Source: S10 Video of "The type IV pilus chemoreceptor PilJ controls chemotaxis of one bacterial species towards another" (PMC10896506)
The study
The authors delete or alter parts of the Pil-Chp system, a putative chemosensory pathway for the type IV pilus of P. aeruginosa, and film single cells on a surface to test what each part does in pilus-based (twitching) movement and in the response to factors secreted by S. aureus.

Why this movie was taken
It is a control for the ΔchpB strain, which lacks the enzyme predicted to demethylate the receptor PilJ. This double mutant also lacks flgK (flagellar hook), so it cannot use flagella. It is filmed with wild-type S. aureus (the caption and frames show coculture, although the main text says monoculture). P. aeruginosa are rods; S. aureus are round cocci. Single panel, phase contrast, 100× objective, no fluorescent marker; cells lie between a coverslip and an agarose pad. Images were taken every 1 s and every 40th is shown, so 40 s per movie frame, for 3 h. The printed clock runs from 2 hr + 1:00:00 to 2 hr + 4:00:00 (3 to 6 h after inoculation). Scale bar 10 µm.

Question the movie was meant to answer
Without flagella, how do ΔchpB cells move over time, if at all, and in which directions relative to S. aureus?

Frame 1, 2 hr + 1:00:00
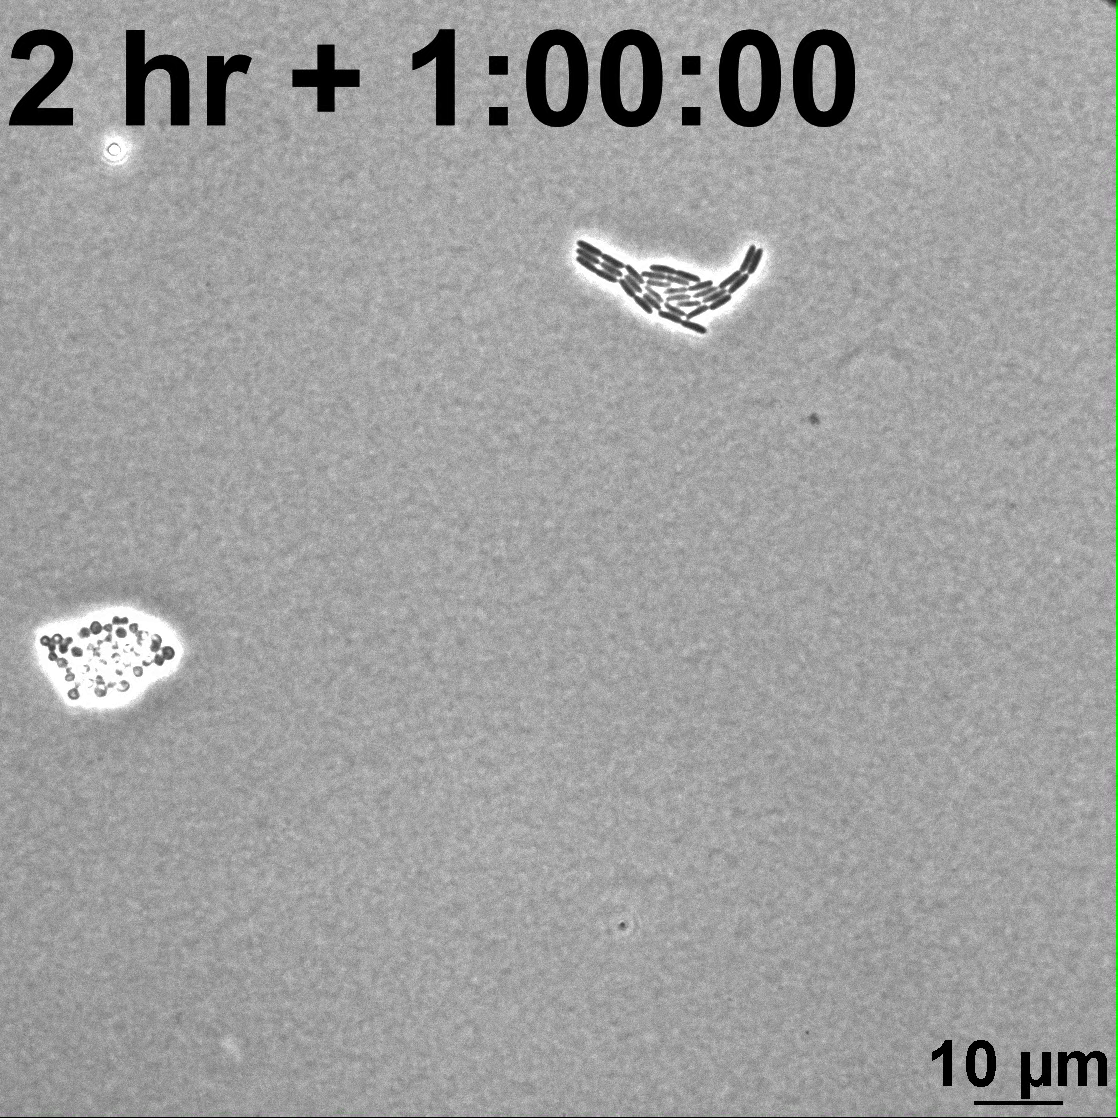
Two species share this surface: a raft of roughly two dozen P. aeruginosa rods and, about 60 µm away, a cluster of several dozen S. aureus cocci. Without FlgK the rods cannot build a working flagellum, so any self-propelled movement should come from type IV pili, which extend from a cell pole, attach and retract to drag the cell forward. From other work, the Pil-Chp pathway controls this machinery: PilJ is its receptor, the kinase ChpA passes phosphate to the regulators PilG and PilH, and ChpB is predicted to strip methyl groups from PilJ, resetting its sensitivity as CheB does in flagellar chemotaxis. Without ChpB, PilJ would probably stay over-methylated, which could disturb signalling and adaptation. The movie asks whether these cells still twitch, and whether they bias their direction toward factors that S. aureus secretes.

At 3 h after inoculation, the rods are still together, lying side by side and end to end in a bent raft, as expected if the daughters of one or a few founders have divided without dispersing. No single rod has left as an explorer. The cocci, packed in a clump, are uninvaded, and their bright interior suggests cells piled in more than one layer. One frame cannot reveal movement or a response.

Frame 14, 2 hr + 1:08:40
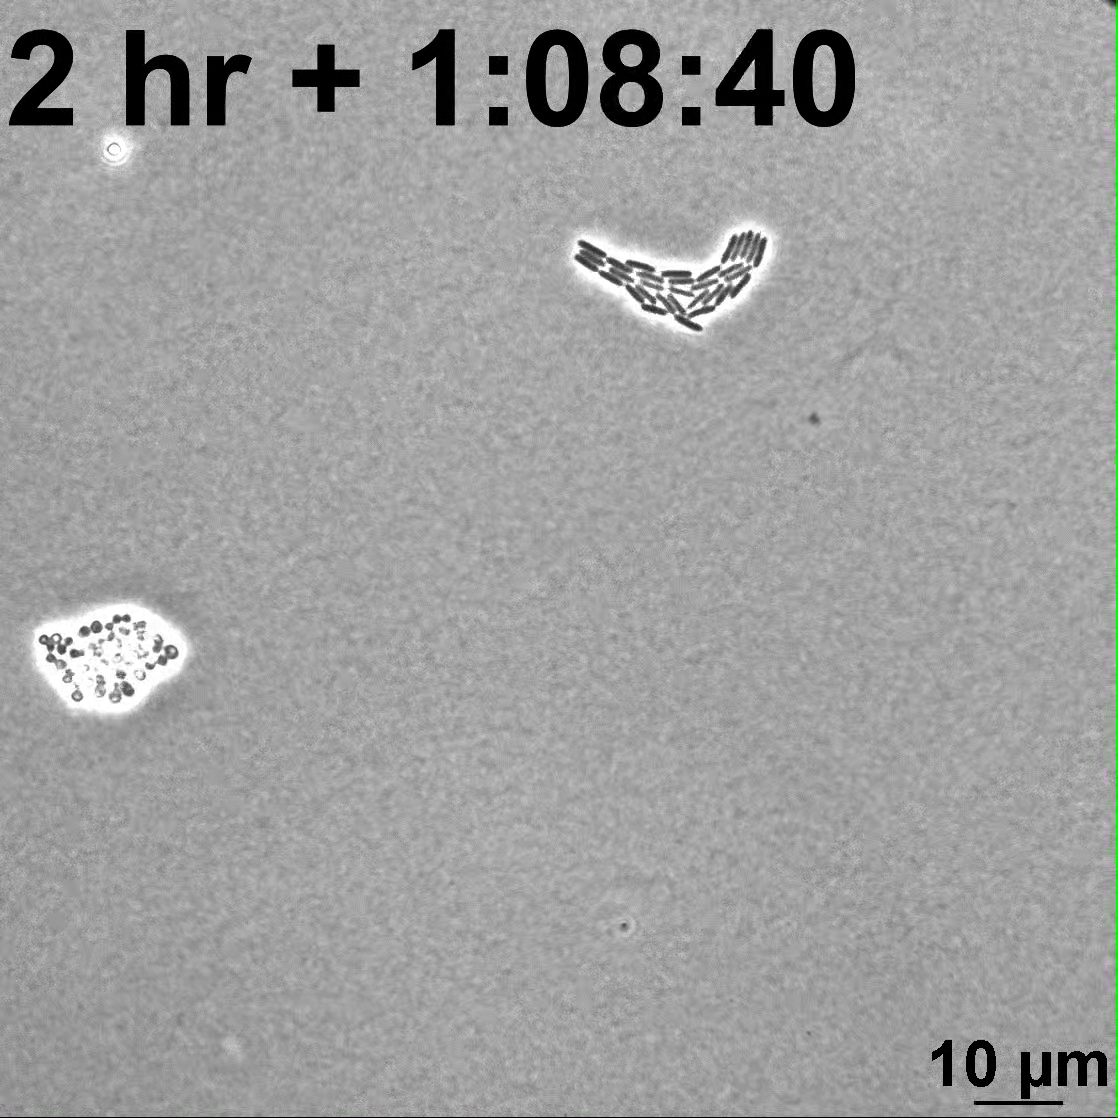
The flagellum-less ΔchpB rods are already rearranging within their raft, probably using type IV pili. Over about 4 min, rods slide along the inner side of the arm farthest from S. aureus, turning a tip about two cells wide into a palisade of about five parallel rods. The middle of the raft loosens and re-sorts, while the tip nearest the cocci barely shifts.

Growth alone should lengthen the rods only modestly in this time, so it cannot easily account for several cells arriving side by side within a minute or two. Pili pulling on the surface or on neighbouring cells would fit, although sudden release of crowding pressure built up by growth could contribute.

The shift leads slightly away from S. aureus, but it is too small and local to indicate a directional response. No rod leaves the group, so side-to-side contacts still seem to hold it together. The S. aureus cluster widens slightly, consistent with continued growth.

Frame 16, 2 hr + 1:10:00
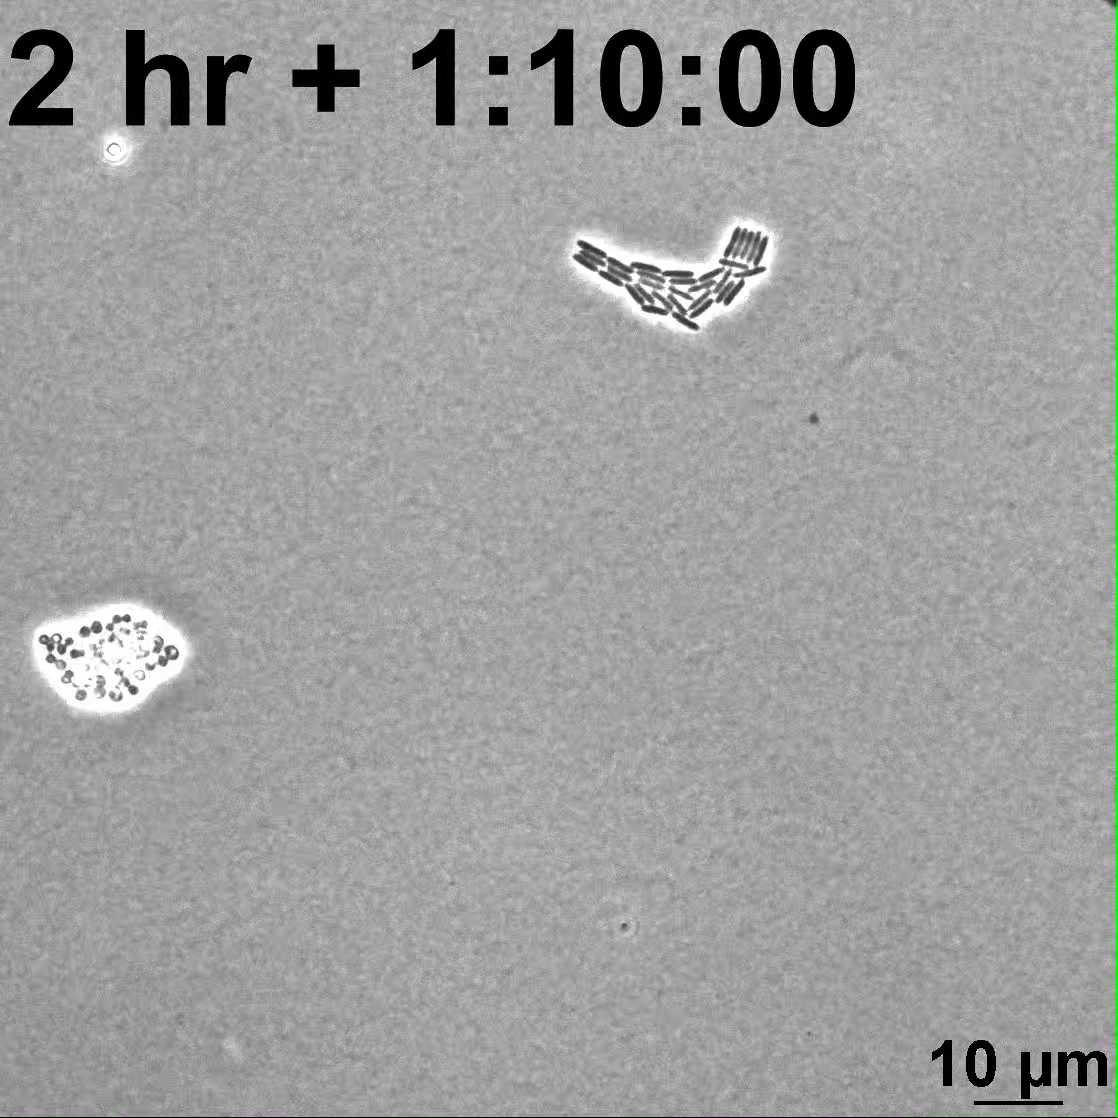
The flagellum-less ΔchpB rods keep re-sorting in short bursts at the arm farthest from S. aureus. Within the first 40 s, rods at the base of the new palisade swing from lying along the arm to lying across it, so that two now sit nearly crosswise under the five upright cells, and one pole juts out from the raft's outer edge. This arrangement then largely holds for the next 40 s.

A pilus pulling from one pole while the rest of the cell is held by neighbours would pivot a rod in this way. Elongation over 80 s should be only a few percent, too little to turn cells so far directly, though a crowded row suddenly buckling could still do it.

The palisade itself stays intact, and the arm nearest the cocci hardly moves. The rods are thus changing orientation and neighbours without travelling, with no sign of a bias toward S. aureus, whose cluster is essentially unchanged.

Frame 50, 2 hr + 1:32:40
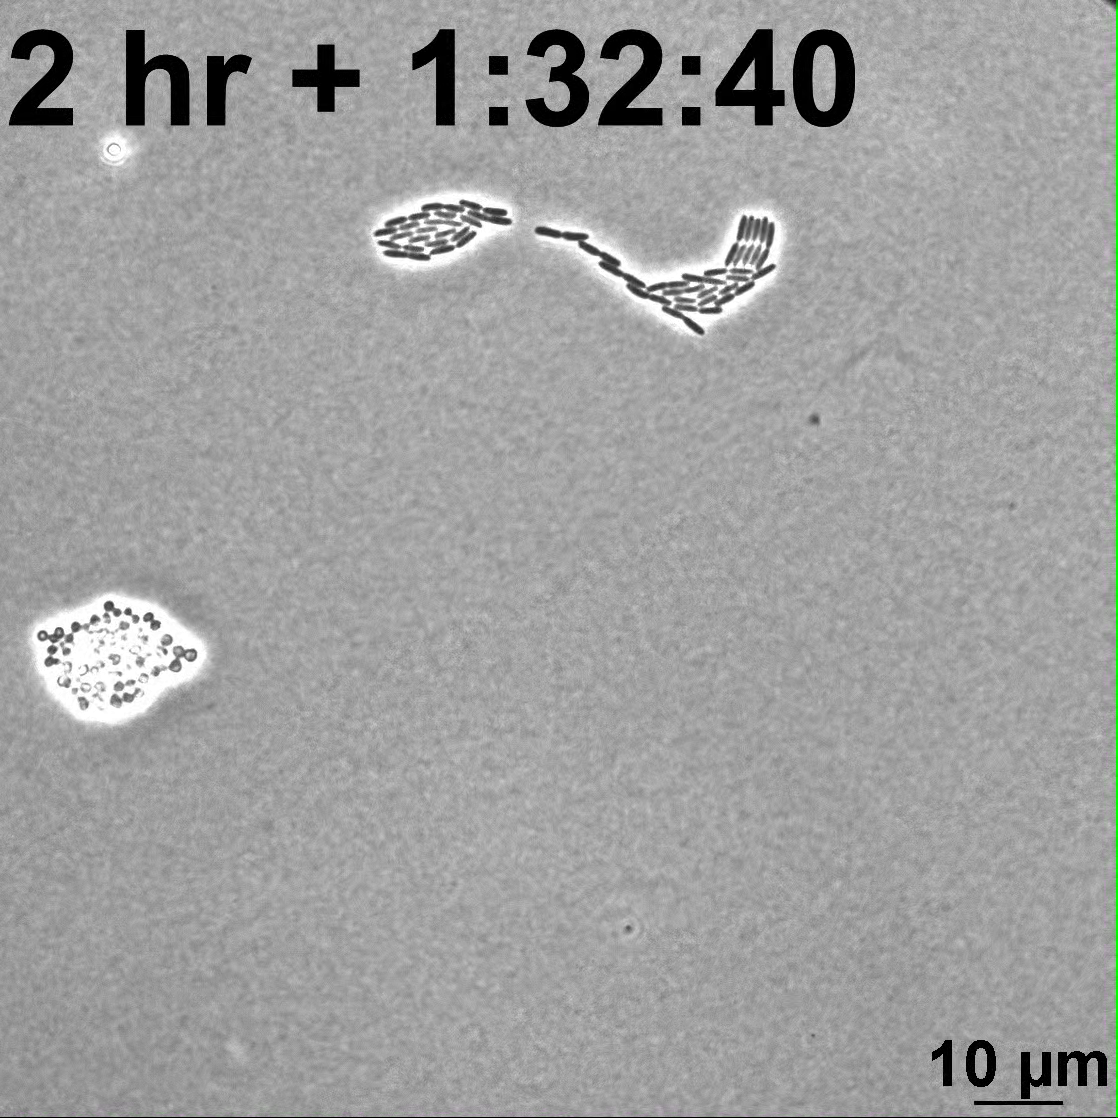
The flagellum-less ΔchpB rods now travel, and they do so mainly as a group, most likely by type IV pili. The formerly quiet arm nearer the cocci streams out in narrow files, its leading edge advancing about 16 µm in 7 min, then only about 6 µm more over the next 15 min. The raft splits, and the advance party broadens into a compact, spindle-shaped raft.

Rods between the groups switch association: middle cells first join the front group, then some string out behind it, one briefly isolated, and end as a single file joined to the rear raft. Growth pressure alone cannot readily open gaps and shift cells between groups, so active pulling is now the stronger explanation. Some rods probably reversed.

The palisade stays put, now in two tiers, as division would produce. The front is roughly 14 µm closer to S. aureus, but moved obliquely, largely along the arm's original axis, so a directed response remains unproven. The S. aureus cluster keeps expanding slowly.

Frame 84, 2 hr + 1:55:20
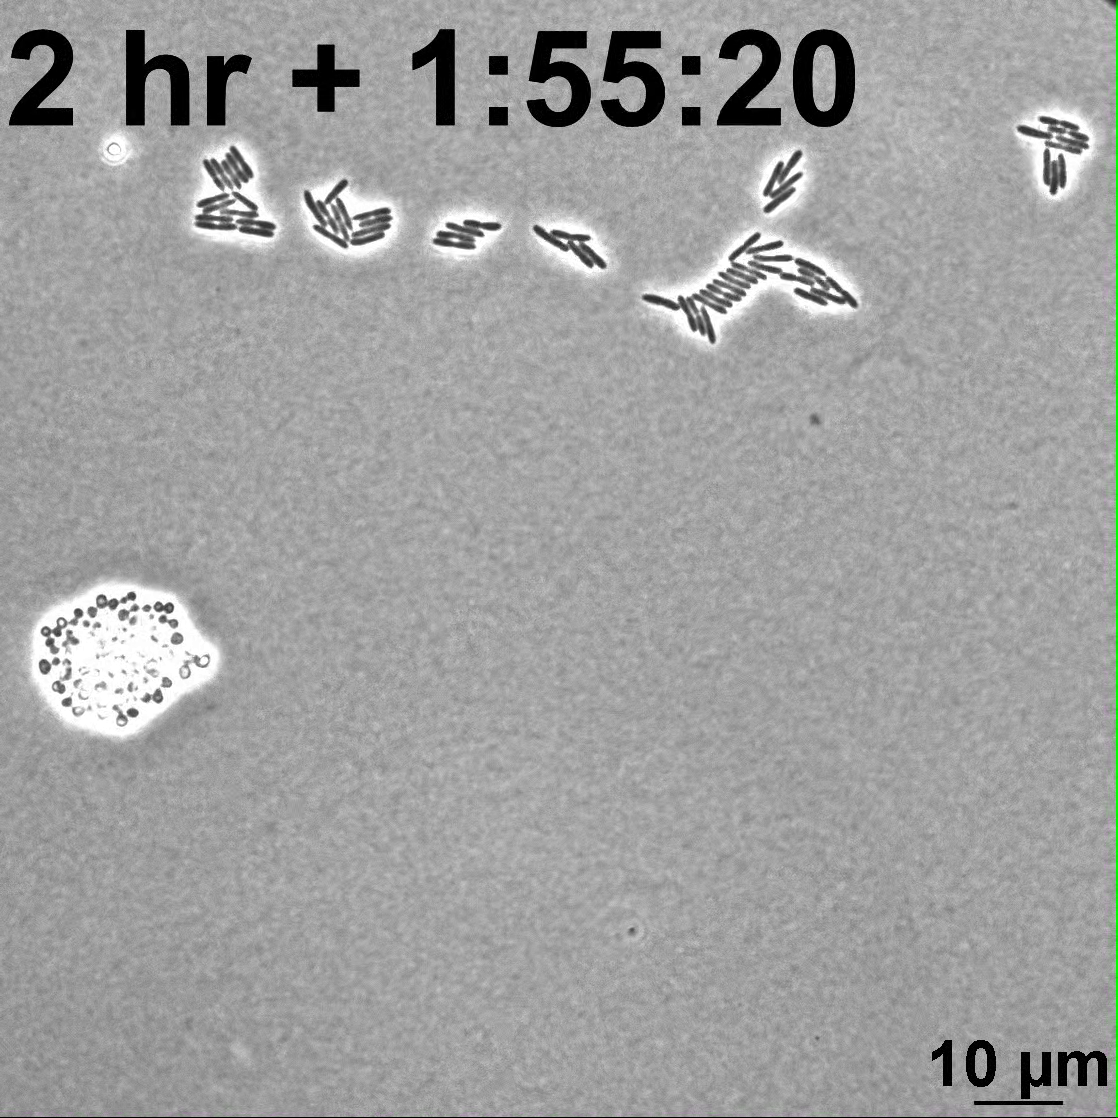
The flagellum-less ΔchpB colony now breaks up, and its packets of rods travel in opposite directions, so losing ChpB and flagella has not stopped surface movement. For about 11 min the rods mainly reshuffle and the front raft creeps forward. Within the next 4 min it advances about 12 µm and fragments. The palisade's outer part also appears to leave, shedding three rods behind it. It covers about 18 µm in 3 min, then stops. Growth cannot throw detached packets this far, which strongly supports type IV pili.

Single rods separate briefly between packets but are back in groups by the end, so the cells probably still adhere or pull on one another. In the rear group about ten rods turn side by side.

Direction argues against attraction: the front packets pass obliquely, only about 5 µm closer to S. aureus, while the far packet ends over 30 µm farther away. Over-methylated PilJ may leave pili active but poorly steered, though this movie cannot show that. The S. aureus cluster rounds and enlarges slightly, still uninvaded.

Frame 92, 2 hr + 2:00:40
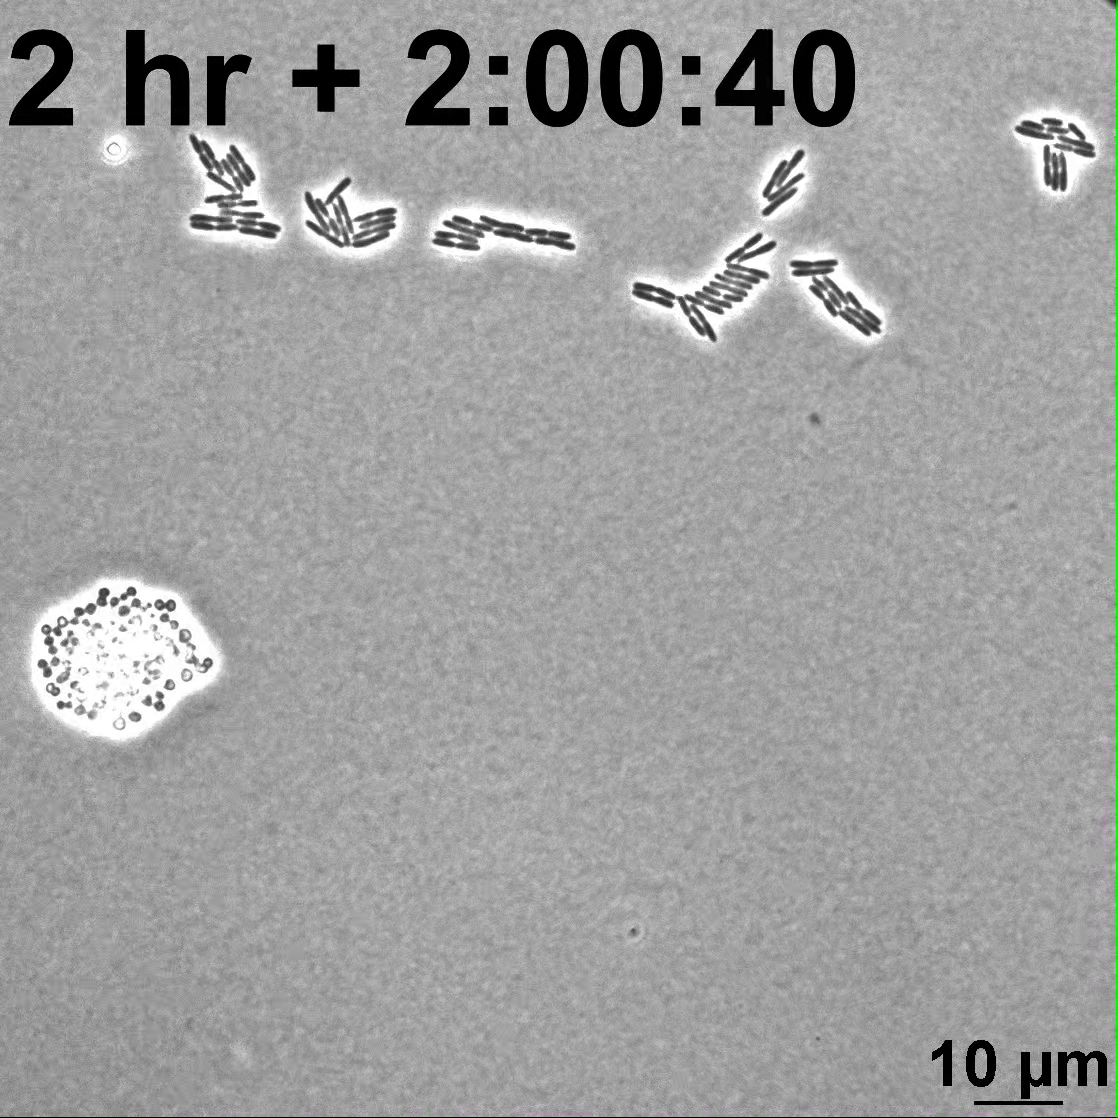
The flagellum-less ΔchpB packets now join and split within a minute or two and then mostly sit still, so their movement stays active but intermittent. A rod bridges the roughly 4 µm gap between the two small middle packets within 40 s, and by 2 min the trailing packet has drawn up behind the other to form one staggered file. Over the same period the rear group's far arm straightens, breaks from the palisade and shifts about 4 µm outward, leaving a clear gap.

Pili attaching to a neighbour or to the surface and retracting could explain both events; closing an open gap this fast is hard to attribute to growth. Later, a rod at the rear group's near end slides out and aligns beside the single protruding rod, and rods in the front packet spread outward on the side away from S. aureus.

The joining packet moves slightly closer to S. aureus while the detached arm moves slightly away, so there is still no shared direction. The cocci barely change.

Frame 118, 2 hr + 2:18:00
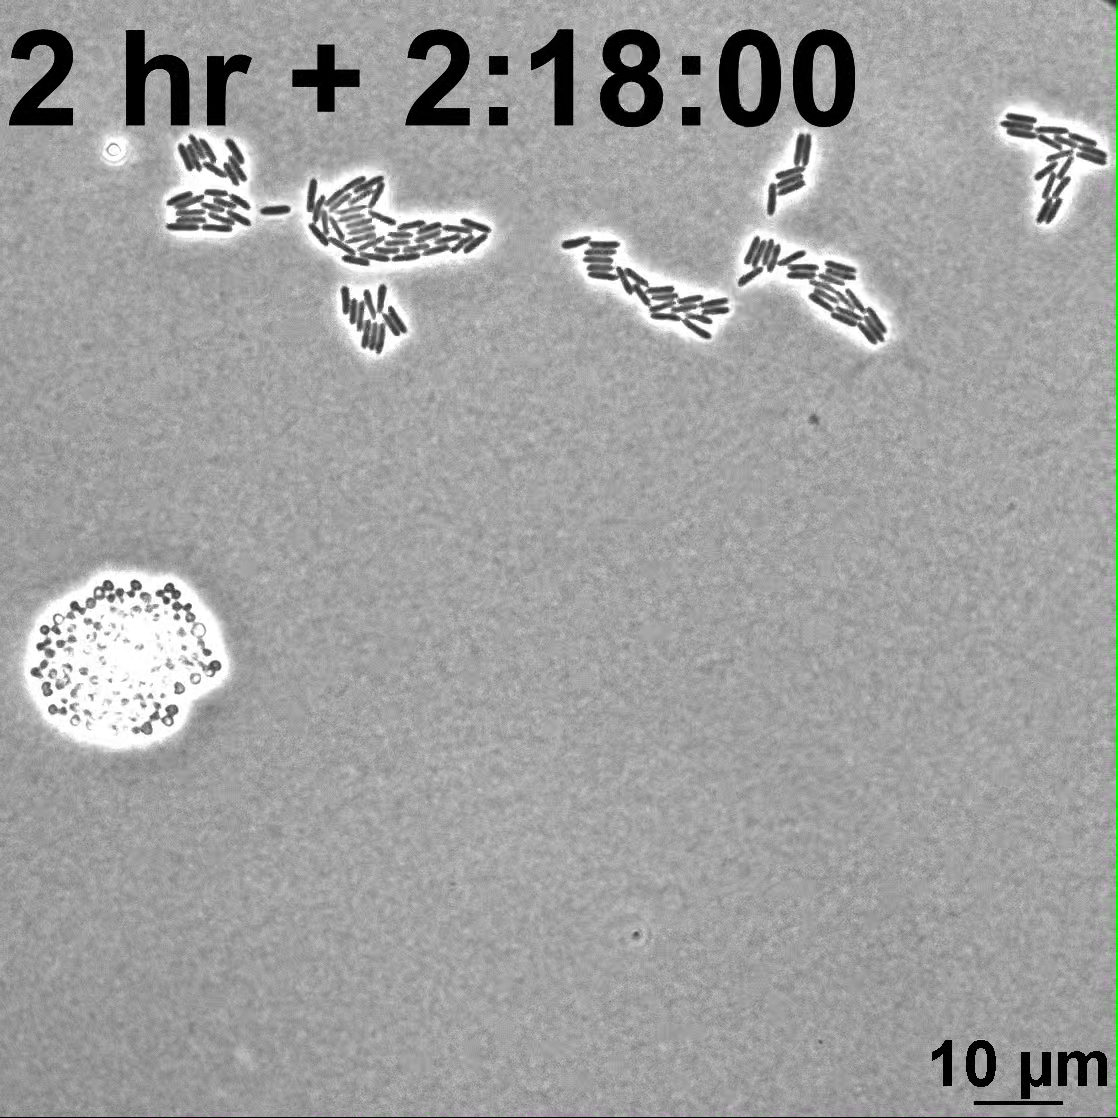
The flagellum-less ΔchpB rods cycle through a full round of assembly and dispersal, most likely by type IV pili. By 2:06:40 the front, middle and trailing packets close into one chain, leaving two rods that stay almost in place. The rear group then streams out about 5 µm toward them, and by 2:12:00 a nearly continuous bridge of rods spans what had been separate colonies.

The bridge soon breaks. Between 2:12:00 and 2:15:20 roughly eight rods push sideways out of the middle raft, about 7 µm, and by 2:18:00 they have detached as a packet. The long ladder of rods in the rear group thins into a curved file and splits, leaving about four parallel rods beside the far arm. Growth may add pressure, but it would not readily open these gaps.

The new packet is the clearest move toward S. aureus so far, roughly 8 µm closer than its parent packet had been. The front packet does not follow, so one excursion is weak evidence of steering. The S. aureus cluster grows slightly and remains uninvaded.

